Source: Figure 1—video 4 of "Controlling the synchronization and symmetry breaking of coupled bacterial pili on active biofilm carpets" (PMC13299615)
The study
The authors grow bacterial biofilms, mainly of Pseudomonas nitroreducens, on nutrient-poor agar (NGM) plates, film their surfaces by time-lapse microscopy, and compare strains, growth conditions and numerical models to study collective behaviour of the bacteria.

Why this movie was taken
It follows one biofilm that began from a single bacterium, as part of the basic description of these biofilms. The strain is not named in the caption; it is probably unmodified-behaviour P. nitroreducens, with no treatment mentioned. There is one panel, in grey, with no fluorescent marker. The paper uses oblique or polarized illumination, which is sensitive to surface relief: bright and dark shading reports surface slopes, not a molecule. Which of the two was used here is not stated. The Methods give 10 s between images in general; the interval for this movie is not given, and no clock or scale bar is visible. The stated image size is 0.5 mm × 0.5 mm, although the frame is not square. The first usable frame already shows a small colony.

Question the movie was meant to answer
How does a colony started from one bacterium develop, and what activity, if any, appears on it, when and where?

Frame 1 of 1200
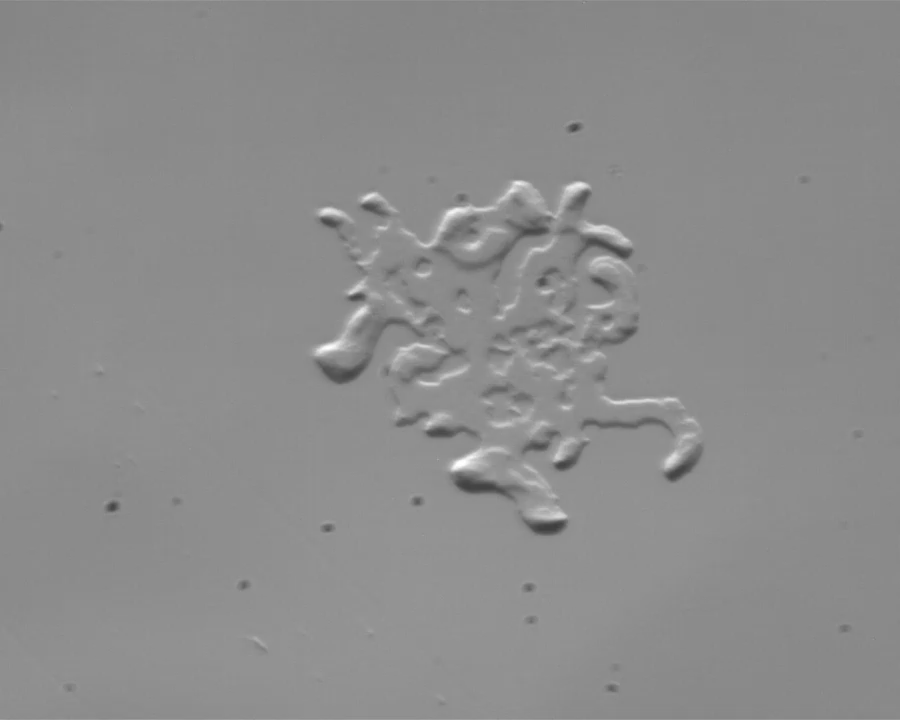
The system is a young bacterial colony, probably *Pseudomonas nitroreducens*, descended from a single cell on nutrient-poor agar. Its parts are the rod-shaped cells, the thin liquid film they share, and probably a secreted polymer matrix. Cells take up nutrients from the agar below, grow and divide, and push on their neighbours, so the colony spreads sideways until crowding makes it pile up. In other pseudomonads, flagella, type IV pili and surfactants also help cells move across a wet surface; whether they act here cannot be told from a still image. The movie asks how such a founder colony fills in and thickens, and whether collective motion appears on its surface.

Already well past the single-cell stage, the colony is spreading unevenly. Cells have heaped into thick, rounded lobes at several points on its rim, and one narrow, hooked arm reaches out over bare agar. Because the shading reports slope, the nearly flat interior is probably a thin, even cell layer. Small rings within it are shaded opposite to the lobes, which suggests pits or gaps not yet filled. Such a ragged outline suggests that groups of cells advance together, by motility or by fluid-assisted spreading, since growth pressure alone would tend to give a rounder edge.

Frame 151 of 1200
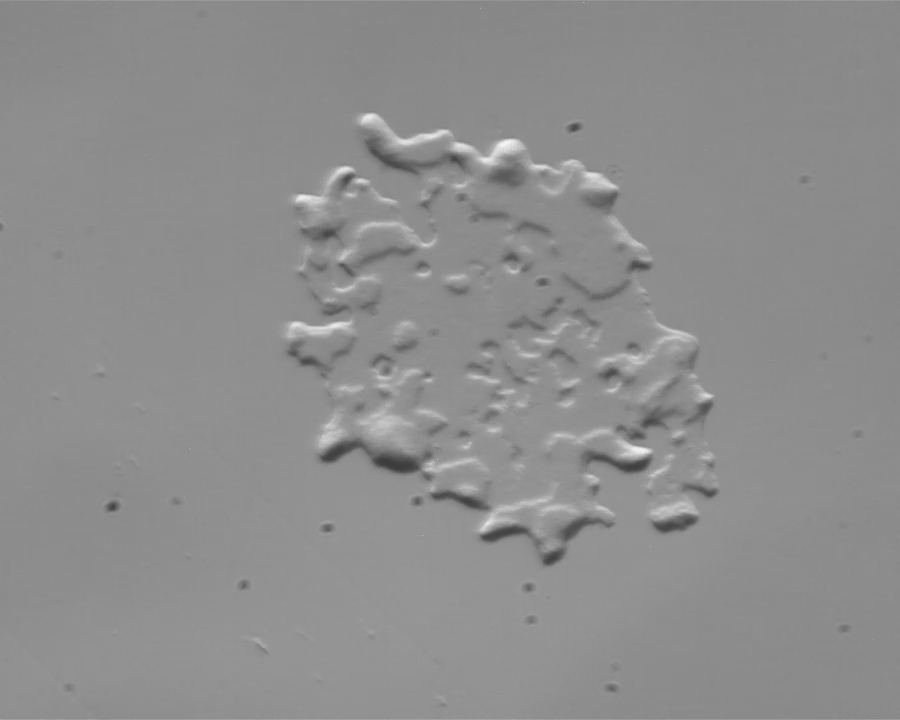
The colony is spreading as a remodelling, fluid-like mass: cells push out in thick lobes, and the bays between them fill with a flatter layer. Covered area has grown by roughly 60%, and the outline is more compact. The hooked arm has broadened and largely fused with the main body. The large lobe on the far side from it has shrunk, while cells have piled into a new heap nearby, and the lowest lobe has flattened into a spiky sheet. On the upper rim a rounded lobe pinches forward, bends and becomes a new finger. Lobes that move, bend and thin are hard to explain by growth in place alone, so cells are probably also being carried or moving in groups within a shared wet film. Growth must supply at least part of the added material.

Interior relief keeps rearranging, with smoother ground across the upper half. Small closed shapes open, merge and vanish within tens of frames, so the thin layer is being reworked continually, but no ordered collective motion is evident. A few small dark dots that never move while relief passes over them are marks in the optics and say nothing about the cells.

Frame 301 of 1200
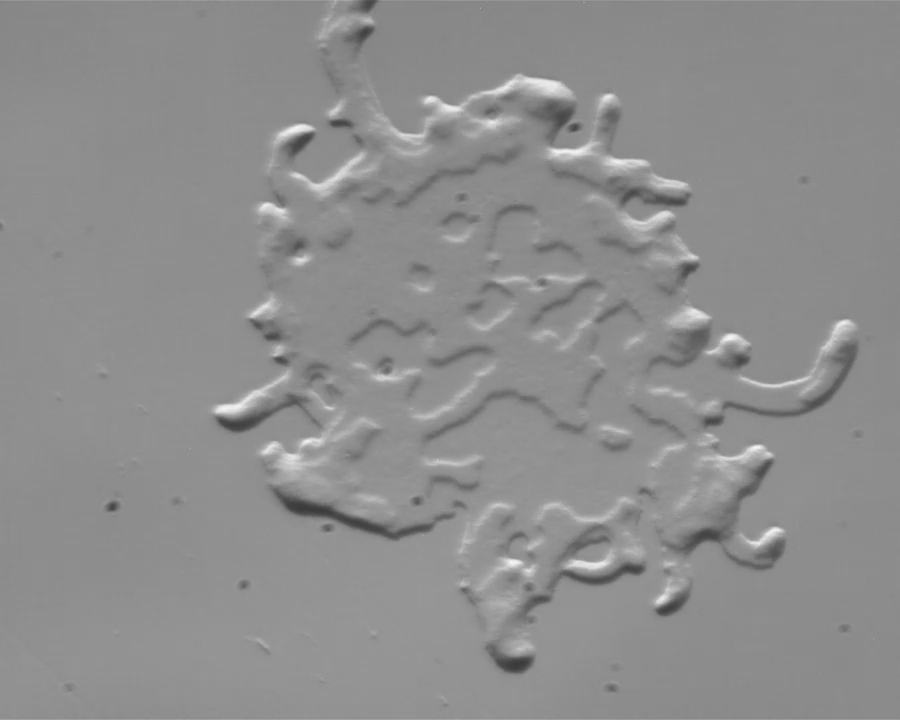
The colony is now expanding in two ways: the rim sends out fingers, and the interior builds up layer by layer. The finger that arose on the upper rim straightens and lengthens until its tip leaves the field. On the right flank, where the first hooked arm was absorbed, a small point becomes a long, curved finger with a rounded tip, and shorter ones form elsewhere. Lengthening at a few tips fits cells being fed outward by group motility or flow in a wet film better than uniform growth pressure. At the lower rim, neighbouring fingers join around bare agar, so some bays are enclosed before they fill.

In the middle, the small gaps first vanish, leaving a broad smooth area by about frame 225. Around frame 237, separate islands appear on that smooth sheet; they are shaded like the raised fingers, widen over some tens of frames and merge with layers advancing from the sides into long steps. Cells probably complete one layer and then start another, by division that forces some of them upward, and the new layer begins at isolated points as well as at its edges. The interior relief I called rearranging is therefore better read as layer edges. No ordered surface motion is evident.

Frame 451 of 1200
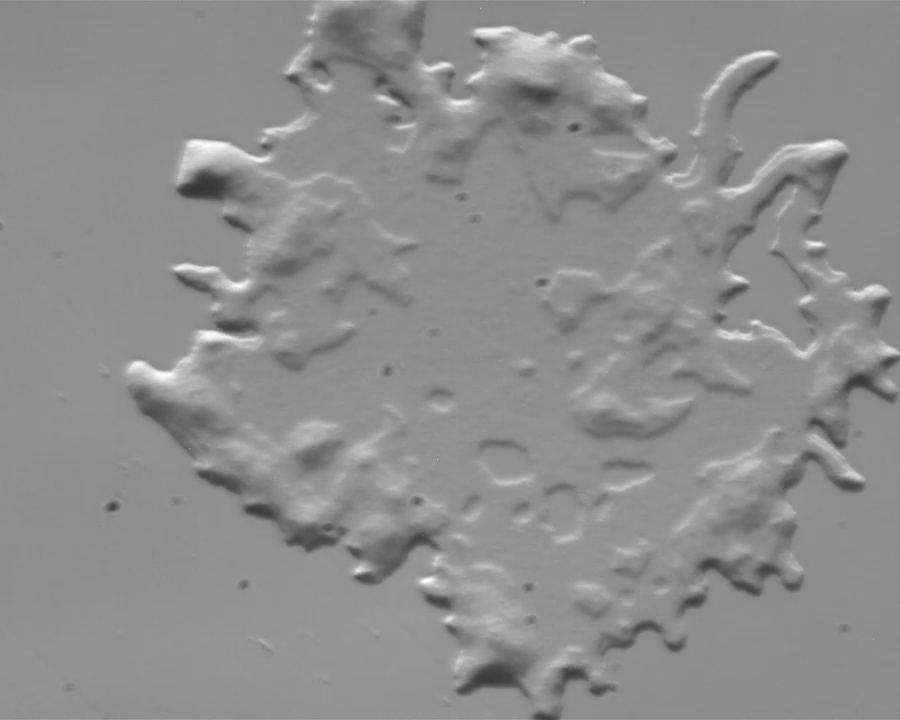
The colony now fills itself in, turning its fingers into continuous sheet. The finger on the left flank curls back toward the neighbouring lobe, fuses with it, and the trapped bare agar fills, leaving one pointed lobe. A finger along the lower right rim also lengthens and is absorbed. The long right-hand finger broadens and sprouts short branches, and a newer finger nearly closes around the bay beside it, which is still open agar. Group advance at tips followed by sideways spreading of cells, probably within a shared wet film, would explain this sequence.

In the middle, the layer that began as islands completes itself. Its islands and steps have joined, and what remains between them are closed outlines shaded opposite to the fingers, which are gaps in the new layer. They round up, shrink and vanish, leaving a broad smooth area. Rounding before closure suggests fluid-like edges, perhaps under surface tension. Thicker, soft-edged mounds then build up on the flanks and near the lower rim, suggesting several stacked layers. No ordered surface motion is evident.

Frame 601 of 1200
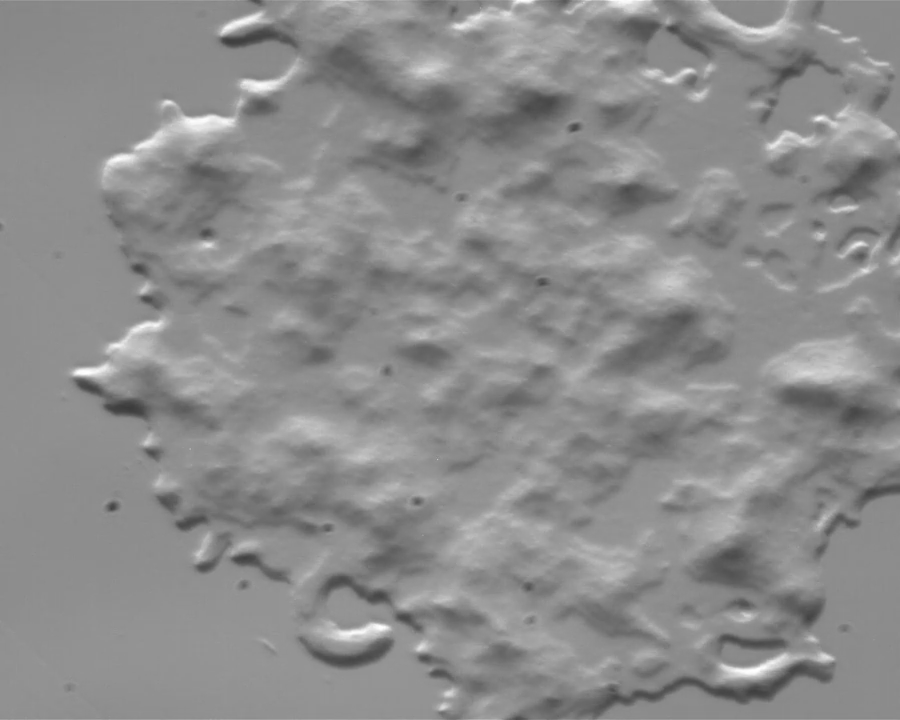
The colony is shifting from lateral spread over a flat layer to thickening across its whole width. The last small gaps in the middle close first. Stacked layers then advance inward from the flanks and lower rim, squeezing the smooth area into shrinking strips until soft-edged mounds cover most of the interior. Division in a crowded layer probably forces cells upward, although cells carried inward from thick lobes could contribute. Only the upper right still has broad flat sheet, where branching fingers have recently filled much of the open bay, so thickening lags behind arrival on new agar.

The rim keeps repeating its enclose-and-fill cycle. On the left flank, the blunt lobe and the finger below it widen and join, and the trapped agar shrinks to a tiny pit. A new finger at the lower rim grows out and hooks back around bare agar.

Near the end of the interval a second kind of activity starts. From about frame 540, a few small patches of the thickened flanks begin to pulse: their surface slope rises and falls every few frames while the mound itself stays put. This is far faster than growth or layer stacking, so cells there are probably moving back and forth or up and down together. The patches are small and scattered, and the flat sheet shows no such rhythm, which suggests that crowding or thickness has to pass some level first.

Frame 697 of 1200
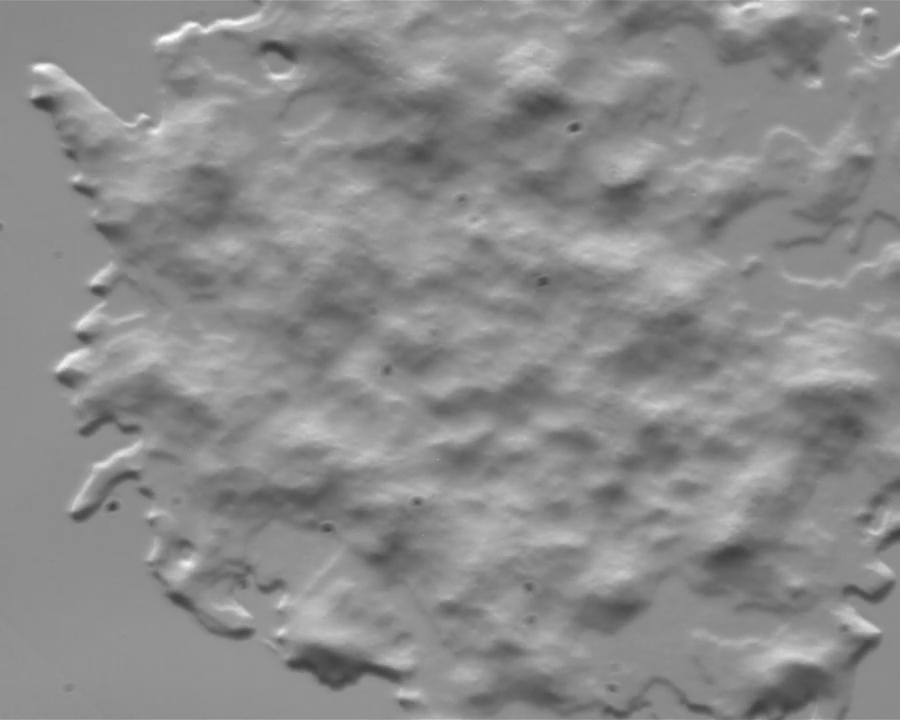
The colony keeps advancing by finger, enclosure and filling, with several cycles now running side by side on the rim. The hooked finger at the lower rim closes its loop early; the trapped agar shrinks inward and is covered about halfway through the interval, leaving flat sheet behind a thick leading lobe. Just beside it, two narrow fingers lengthen, bend and fuse sideways, and the pit between them then largely fills. New fingers start meanwhile on the left flank, and the upper-left lobe draws out into a long point. Growth concentrated at tips, with nearby bays lagging, suggests an unstable advancing front, probably fed by cells moving or carried in the wet film as well as by division.

Thickening follows: in the upper right, the bay and small gaps close, then long layer edges cross the new sheet. Across the older interior, smooth strips disappear and the mounds become broader, consistent with continued stacking.

The pulsing spreads with the mounds. Dozens of small patches across the thick interior now beat every few frames, where only a few did before, while the new sheet behind the rim stays quiet. Neighbouring patches beat at similar but not identical rates, so they look like many local oscillators that are only loosely coupled and do not yet form long fronts.

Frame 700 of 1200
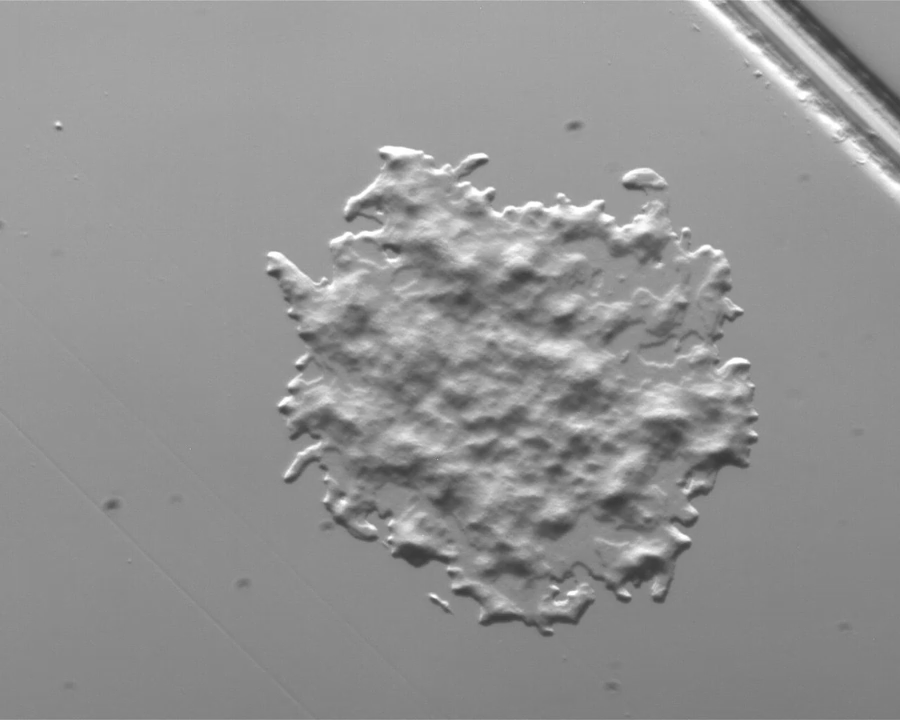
The colony itself hardly changes here. The magnification has dropped by half, so the whole biofilm is visible and its apparent shrinkage is not retreat. Fingers and lobes surround a roughly round body, so local advances nearly average out around the circumference, with a broad notch along the upper rim. This fits outward spreading onto nutrient agar on all sides, with instability of the front roughening it.

Mounded, probably multilayered biofilm occupies most of the interior, while flat sheet persists mainly behind the upper-right and lower rims, supporting thickening that lags behind arrival. Two raised patches lie just beyond the rim, one at the upper right and a smaller one below. They may be detached cell groups or fingertips joined by a layer too thin to show.

Four frames are too few to follow the pulsing of the mounds, which needs several frames for each beat.

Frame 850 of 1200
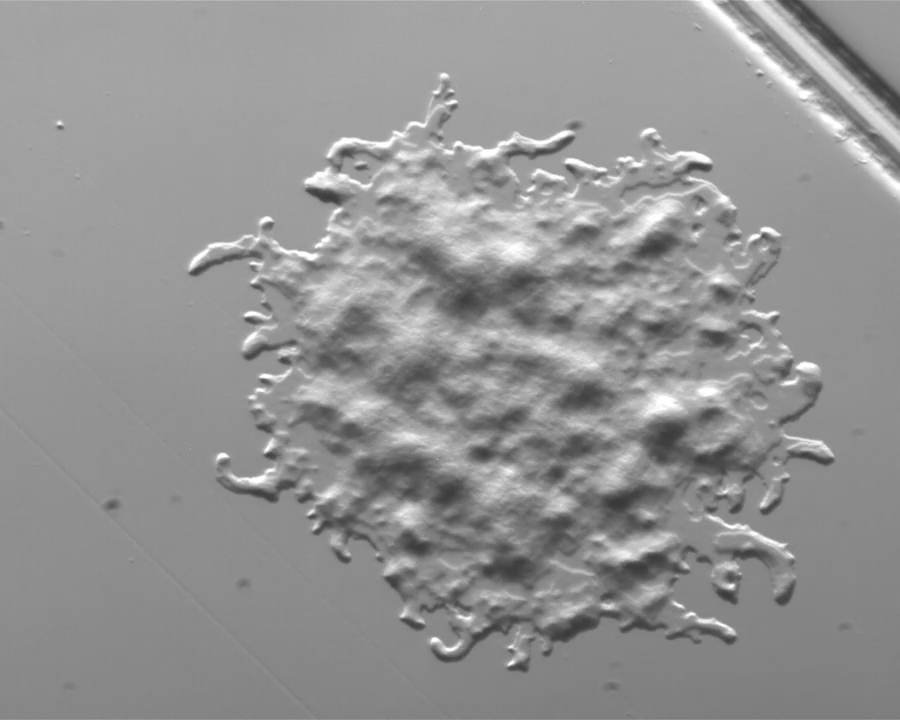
The colony's rim now advances faster at its tips than the bays behind can fill. Short lobes become long, often hooked or branched fingers around much of the circumference, while the body widens more modestly; covered area still grows by about 40%. This strengthens the case for an unstable front, probably fed by division plus group motility or flow in the wet film. The patch beyond the upper-right rim soon joins the colony through flat sheet, and the lower one is absorbed later. That fits temporary separation or an unseen thin connection.

Thickening follows outward: mounds cover most of the flat sheet at the upper right, leaving a newer flat band nearer the edge. In the older interior, several large mounds stay in place while their relief deepens and broadens. The thick biofilm is therefore probably growing upward locally, by division and stacking, rather than being carried outward as a whole.

The standing mounds are nevertheless active. Across most of the thick interior the surface beats every few frames, and the beat appears as many short curved wavelets that shift position from one moment to the next. Large neighbouring areas now share nearly one rhythm. Coupling between adjoining cell groups, mechanical or through the fluid, could produce this, but the movie does not report which. Fingers and flat sheet at the rim show none of it.

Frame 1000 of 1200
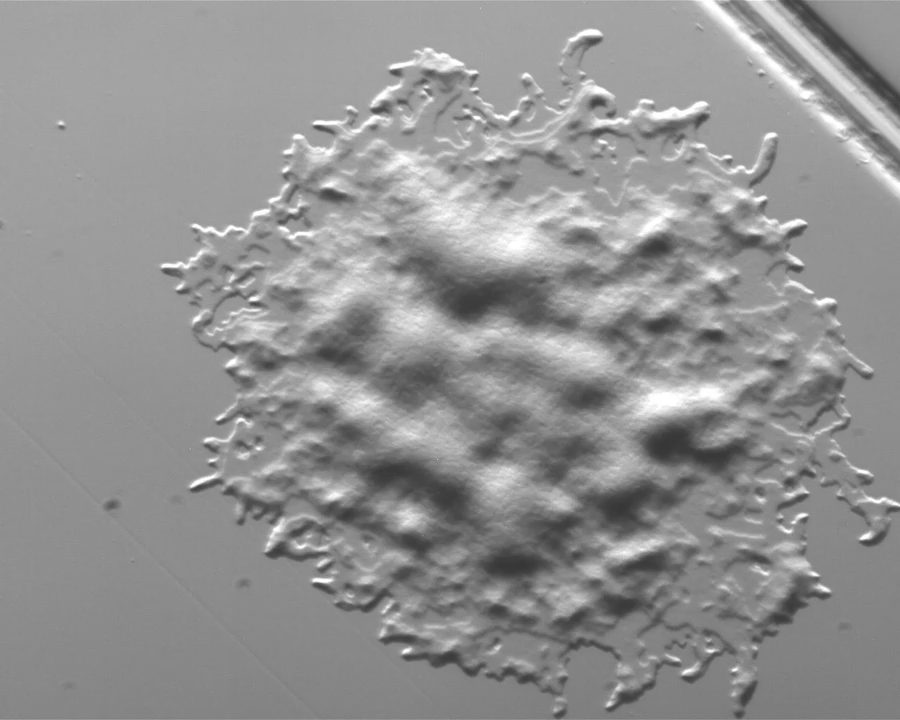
The colony now fills in behind its fingers faster than most tips advance, reversing the previous interval's trend. At the lower right, a hooked finger curls into a loop, then closes, and its enclosed agar largely fills. On the left flank, a long finger branches into a lacy patch. The rim thus becomes a fringe of shorter spikes, although one right-hand finger keeps lengthening and branching. Sideways spreading from branched fingers, probably by growth plus movement in the wet film, would explain this. Inside the upper rim, small gaps and steps come and go, leaving a broad smooth band whose boundary with the thick biofilm barely advances.

In the older interior, fine relief gives way to fewer, broader and steeper mounds that stay largely in place. Continued local growth probably raises them, while a cohesive, fluid-like surface may smooth or bury smaller bumps.

The pulsing organizes into surface waves on this thick part. Early on the fronts are short and crowded; by about frame 950 longer crescents cross several mounds, and each place repeats roughly every three to five frames. The mounds do not travel with the waves, so cells probably move back and forth or up and down in turn and pass on the motion rather than themselves. Each front shifts a large part of its spacing between the views compared, so the direction of travel cannot be settled.

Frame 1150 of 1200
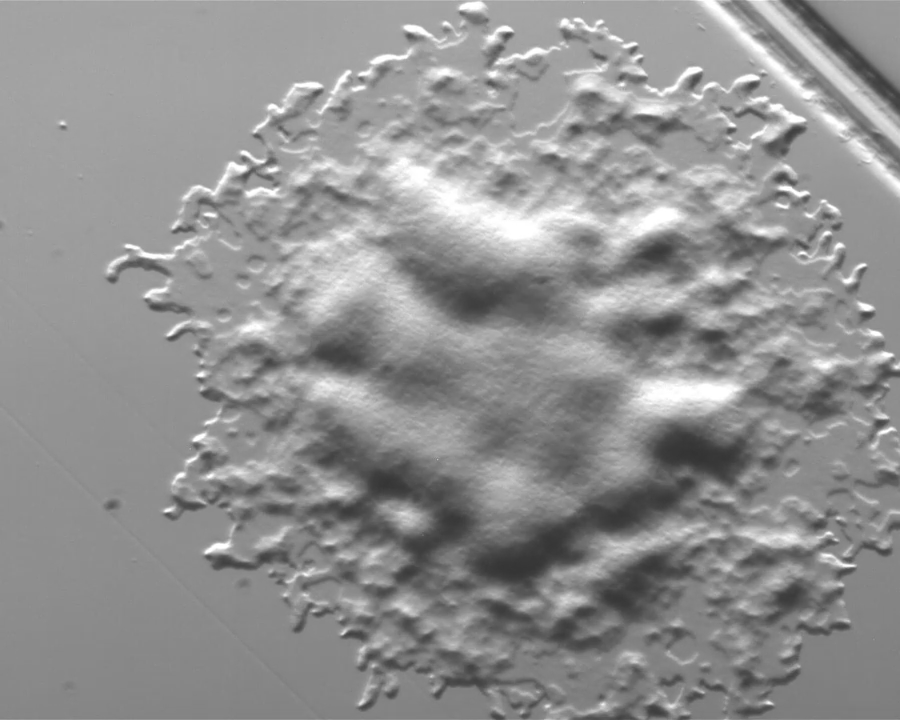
The thick centre of the colony is merging into one continuous mass that carries coordinated waves. Separate mounds there lose the hollows between them, leaving a broad, gently sloped surface, while the slopes around it steepen and one joins into a long lower edge. Division could fill the hollows from below, with levelling by surface tension or by cells moving within a fluid-like matrix; the frames cannot separate these. The main ridge above stays in place but becomes smoother, again favouring local thickening over outward transport.

Over this mass, crescent-shaped and closed ring-shaped fronts recur around at least two sites, one above the other, and some end in a hook like the tip of a spiral. The active area roughly doubles, and most of the centre now keeps a single rhythm. Continuous thick biofilm probably couples neighbouring groups better than separate mounds did. The paper's companion movie of a biofilm centre is described as attached bacteria that periodically lift up, like a stadium wave; the same may hold here, though single cells are not resolved.

The thickening that had stalled inside the upper rim resumes: steps cross the flat band, then small mounds cover much of it, leaving newer sheet farther out. On the left flank, the lacy patch fills and begins to mound while one finger beyond it lengthens and hooks. The upper hooked finger and its upper-right neighbour are absorbed into wider lobes. The rim stays free of waves.

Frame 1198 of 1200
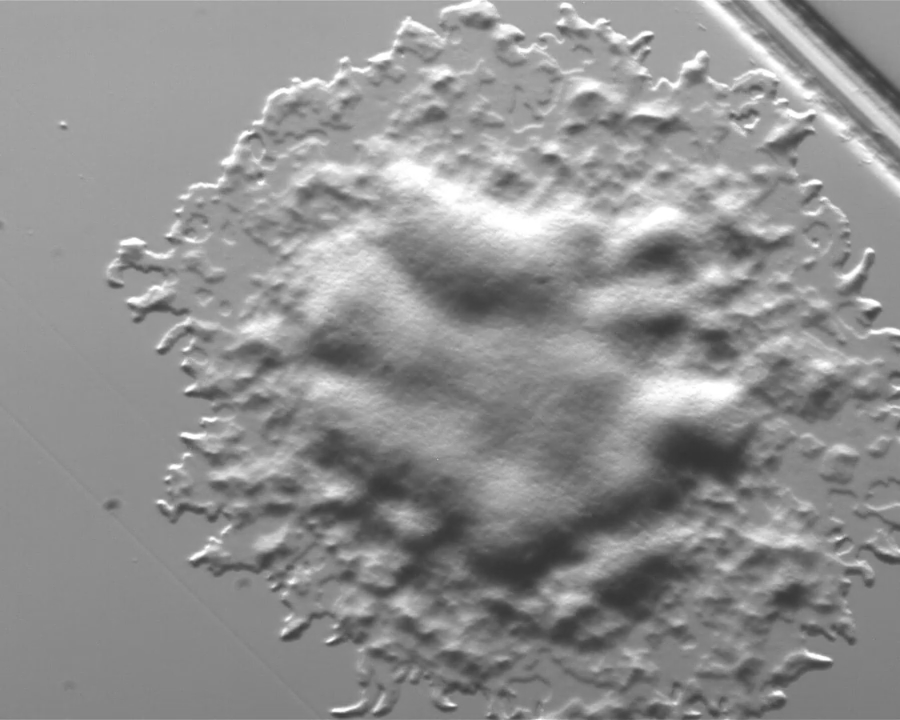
The colony is still moving outward at its rim, while its thick centre keeps its shape but not its stillness. At the right, one finger lengthens mainly in the first half, then mostly stops as its base widens. Just above it, several fingers join, and the gaps between them largely fill, leaving flat sheet behind a thin raised edge. The hooked left-flank finger thickens and branches, and new fingers extend at the lower rim. Tips that start and stop separately suggest locally controlled advance, probably limited by how fast cells and fluid reach them.

In the right-hand flat sheet, small rounded patches appear apart from the main mass, then widen and roughen into low mounds. New layers therefore seem to start locally, probably where division forces cells upward, and need not all spread from older mounds.

The central ridges stay in place with only slight smoothing, yet waves keep running over them. Long curved and V-shaped fronts, wider than those seen before, recur over the smooth central mass every few frames, with smaller hooked fronts beside them. So the biofilm now has two zones: a rim that grows by fingering, filling and stacking without detectable waves, and a thick core whose cells act together rhythmically. The limit between the zones roughly follows the thickness of the biofilm, which suggests that enough stacked or attached cells are needed for the waves.

